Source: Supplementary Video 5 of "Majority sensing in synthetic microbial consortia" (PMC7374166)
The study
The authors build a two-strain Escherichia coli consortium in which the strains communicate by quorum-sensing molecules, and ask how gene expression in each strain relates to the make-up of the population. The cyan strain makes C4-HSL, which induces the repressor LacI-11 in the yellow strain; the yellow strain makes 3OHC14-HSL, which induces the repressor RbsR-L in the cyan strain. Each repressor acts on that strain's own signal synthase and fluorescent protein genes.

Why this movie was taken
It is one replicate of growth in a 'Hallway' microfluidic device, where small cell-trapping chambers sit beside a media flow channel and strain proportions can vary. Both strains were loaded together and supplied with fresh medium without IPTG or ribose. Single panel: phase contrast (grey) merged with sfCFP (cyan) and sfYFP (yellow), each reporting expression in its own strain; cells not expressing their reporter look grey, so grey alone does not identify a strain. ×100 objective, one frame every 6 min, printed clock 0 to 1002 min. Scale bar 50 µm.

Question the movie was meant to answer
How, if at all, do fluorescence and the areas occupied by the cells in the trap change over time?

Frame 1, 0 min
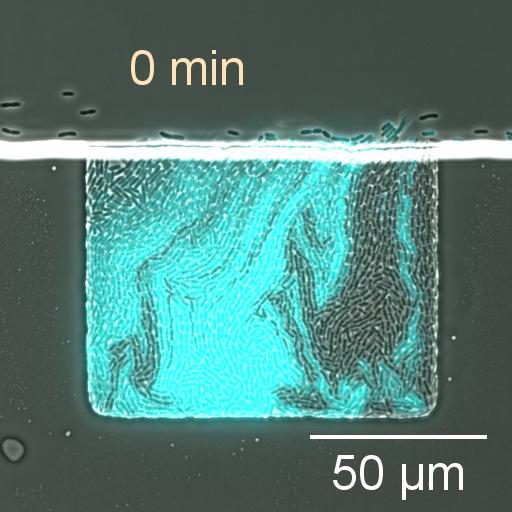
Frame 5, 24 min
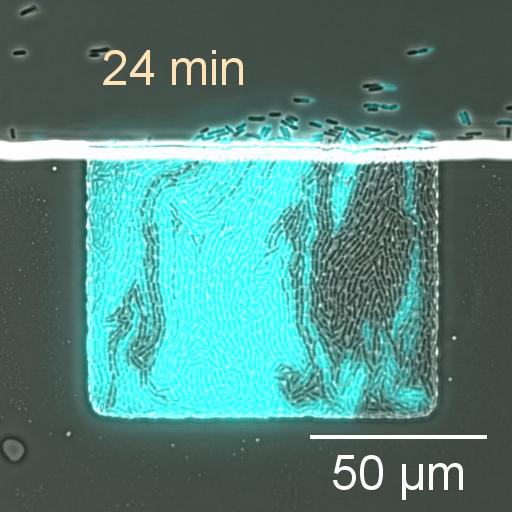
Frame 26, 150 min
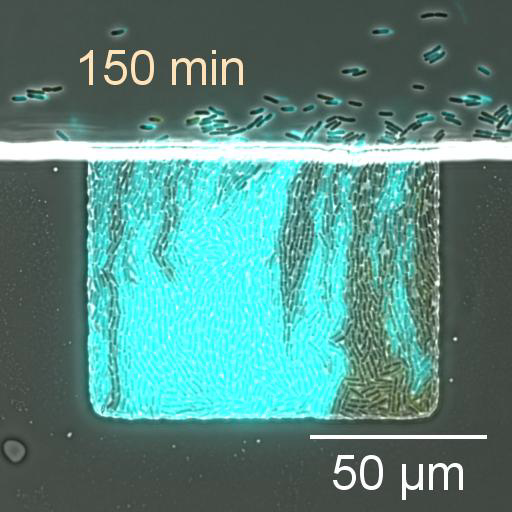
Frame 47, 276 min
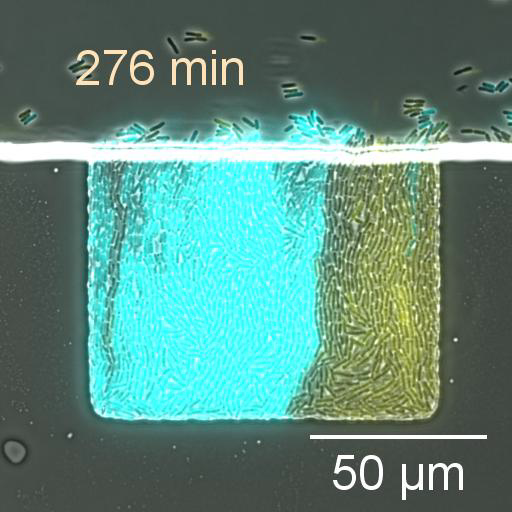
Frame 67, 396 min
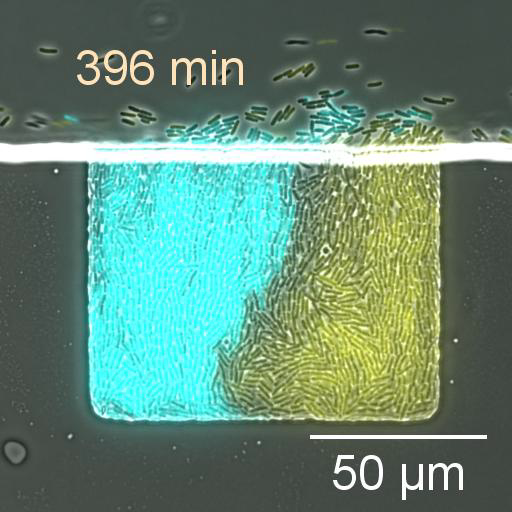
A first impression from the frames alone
SfYFP strain switches on as a minority while the sfCFP strain holds most of the trap and stays bright. Seen: sfYFP is undetectable at 0 min although dark cells cover a substantial patch. It appears at about 108 min and strengthens through 276 min, while sfCFP cells still hold roughly two-thirds of the trap. Known: majority C4-HSL should keep LacI-11 active. Inference: the starting off-state may be inherited from loading or preculture (residual signal or LacI-11 diluted over several generations), or outflow may hold C4-HSL below threshold in a wide enough block. Composition alone does not predict this switch.

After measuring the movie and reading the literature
Yellow bacteria light up while still outnumbered
In one trap filled mostly by bright cyan bacteria, dark patches start making yellow protein after about 100 minutes while still a small minority, and two of three sister traps began with yellow off although dark cells filled most of the space, so in the first hour or two the share of each strain alone does not say who is lit.

The observation holds in this one trap. The tests that would settle its cause do not exist here: no non-signalling control was filmed in this device, and neither signal nor repressor was measured.

No yellow is detectable for the first hour and a half, although a dark block fills about a quarter of the analysed area at the start. Yellow then rises from about 96-144 min, depending on threshold, when non-cyan cells hold 11-16% of the trap, and is strong at 276 min with cyan still covering about two thirds and not visibly dimmed. The red channel, which cyan does not enter, and a constant background exclude bleed and rescaling.

The sister traps narrow the causes. Yellow is off at clock 0 in 4 of 4 majority-wins movies measured. In 2 of them (Videos 3 and 4) dark cells, which later turn yellow in place, already hold about 70% of the area; a pure majority rule predicts yellow on. In Video 4 the block lights up without widening, while cyan area and brightness are higher than at the start. Cyan also starts dim and brightens in 4 of 4. Switching on as a clear minority is seen in 1 of 4; in the others dark cells held 43-60% at the first onset, and the order of onset roughly follows fraction, which speaks for the published rule. Width and fraction cannot be separated with four traps.

So the first reader's statement that composition alone does not predict the switch is supported. Partner signal left from preculture is not: the strains were precultured separately. The mixed, concentrated loading before xylose medium (which induces AiiA) arrives is more plausible, but that is inference, and plain recovery of reporters after loading is not excluded.

Once on, yellow is dimmest beside cyan and generally climbs over 10-20 um in 4 of 4 traps, with exceptions: deeper bins here are at times dimmer, and halo may inflate the nearest 5 um. Local C4-HSL repression is the natural, untested reading.

The paper plots the rise for this trap (Supplementary Fig. 9, bottom left) with yellow near half-maximum at an estimated fraction near 0.3, and reads such curves as fluorescence following ratio. Its estimated yellow fraction starts near zero, missing the early dark block. Distance-limited signalling between strains in microfluidic chambers is known (PMC7228966, PMC8055654). What remains new is a caveat about four traps: in the first one to two hours fraction alone does not give the state. A matched test is loading at several ratios, with and without xylose, beside the non-signalling strains.

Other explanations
A. Local geometry/outflow alone (about 20%): C4-HSL falls below threshold once a block is wide enough. For: gradients; latest onset in the trap with the narrowest block (9-11 um, against 27-34 um). Against: Videos 3 and 4 have 22-28 um blocks that are off at 0 min; Video 4 switches at constant width. With 4 traps, width and strain fraction are confounded. B. Signalling-independent recovery of reporters or growth after loading and objective change (about 25%). For: both colours dim at first; yellow is also off at 0 min in Video 6 with other promoter logic. Against: distance dependence, and twofold spread in onset. Needs the non-signalling control; cannot be run here. C. Trap-wide strain fraction, the published account, as sole cause (about 5%). For: 2 of 4 onsets (Videos 3, 4), or 3 of 4 at the 6-unit threshold (Video 1 too), occur with dark area above half, and the order of onset roughly follows fraction. Against: Videos 3 and 4 off at 0.68-0.72, Video 5 on at 0.11-0.16. D. Artefact: rescaling and cyan bleed rejected; blur and halo can inflate the gradient within about 5 um. E. Early dark cells are OFF cyan cells: true for some near the opening at 0 min; unlikely for blocks in Videos 1, 3, 4, which turn yellow in place.

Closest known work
Nearest: PMC7374166 (source, opened), which plots the rise for this trap; left over are the off-state of majority dark blocks at clock 0 in 2 of 4 traps, the joint early brightening of cyan, and the distance gradient. PMC7228966 (opened, passages): E. coli sender-receiver chambers; receiver expression falls with distance from senders, and a C4-HSL/C14-HSL oscillator is altered by separation. Same: distance-limited AHL signalling. Differs: fixed separations, activation rather than repression, no loading transient. PMC8055654 (opened, passages): B. subtilis in 100 x 60 um open-sided chambers; communication range about 5 to 87 um from producer-receiver boundaries. Same: local rather than chamber-wide sensing. Differs: peptide signals, no mutual repression. PMC8489724 (abstract only): model of two-strain population dynamics. The authors' 2019 device paper and their earlier co-repressive model (ref. 36) were not found in the searchable set and not read, so they may contain part of this.

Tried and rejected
Against or inconclusive: (a) Edge profiles, cyan on (354-486 min) against off (798-918 min): 50-75% width 5.6-12 um against 1.7-2.3 um; but 50-90% width at 870 min is 15 um, frames between vary (8.8 um at 654 min, 1.4 at 750), and alignment was on the yellow edge, so only weak support for a real rim. (b) Distance bins not monotonic in the main movie, as listed; small-area bins at 0-12 min in Video 1 read 8-10 units while other bins read about 0-2, so single bins carry errors of that size. (c) Brightest 2% of pixels read 17-33 units before any yellow, from phase texture; only means were used. (d) Thin strands: repressed yellow or OFF cyan, cannot tell. (e) Cyan saturation prevents a test of slight cyan repression. (f) Preculture signal as the cause: not supported, strains were precultured separately. Not run: non-signalling control, onset against width across many traps, cell tracking, analysis of Videos 6 and 7. Searches gave no closer paper.

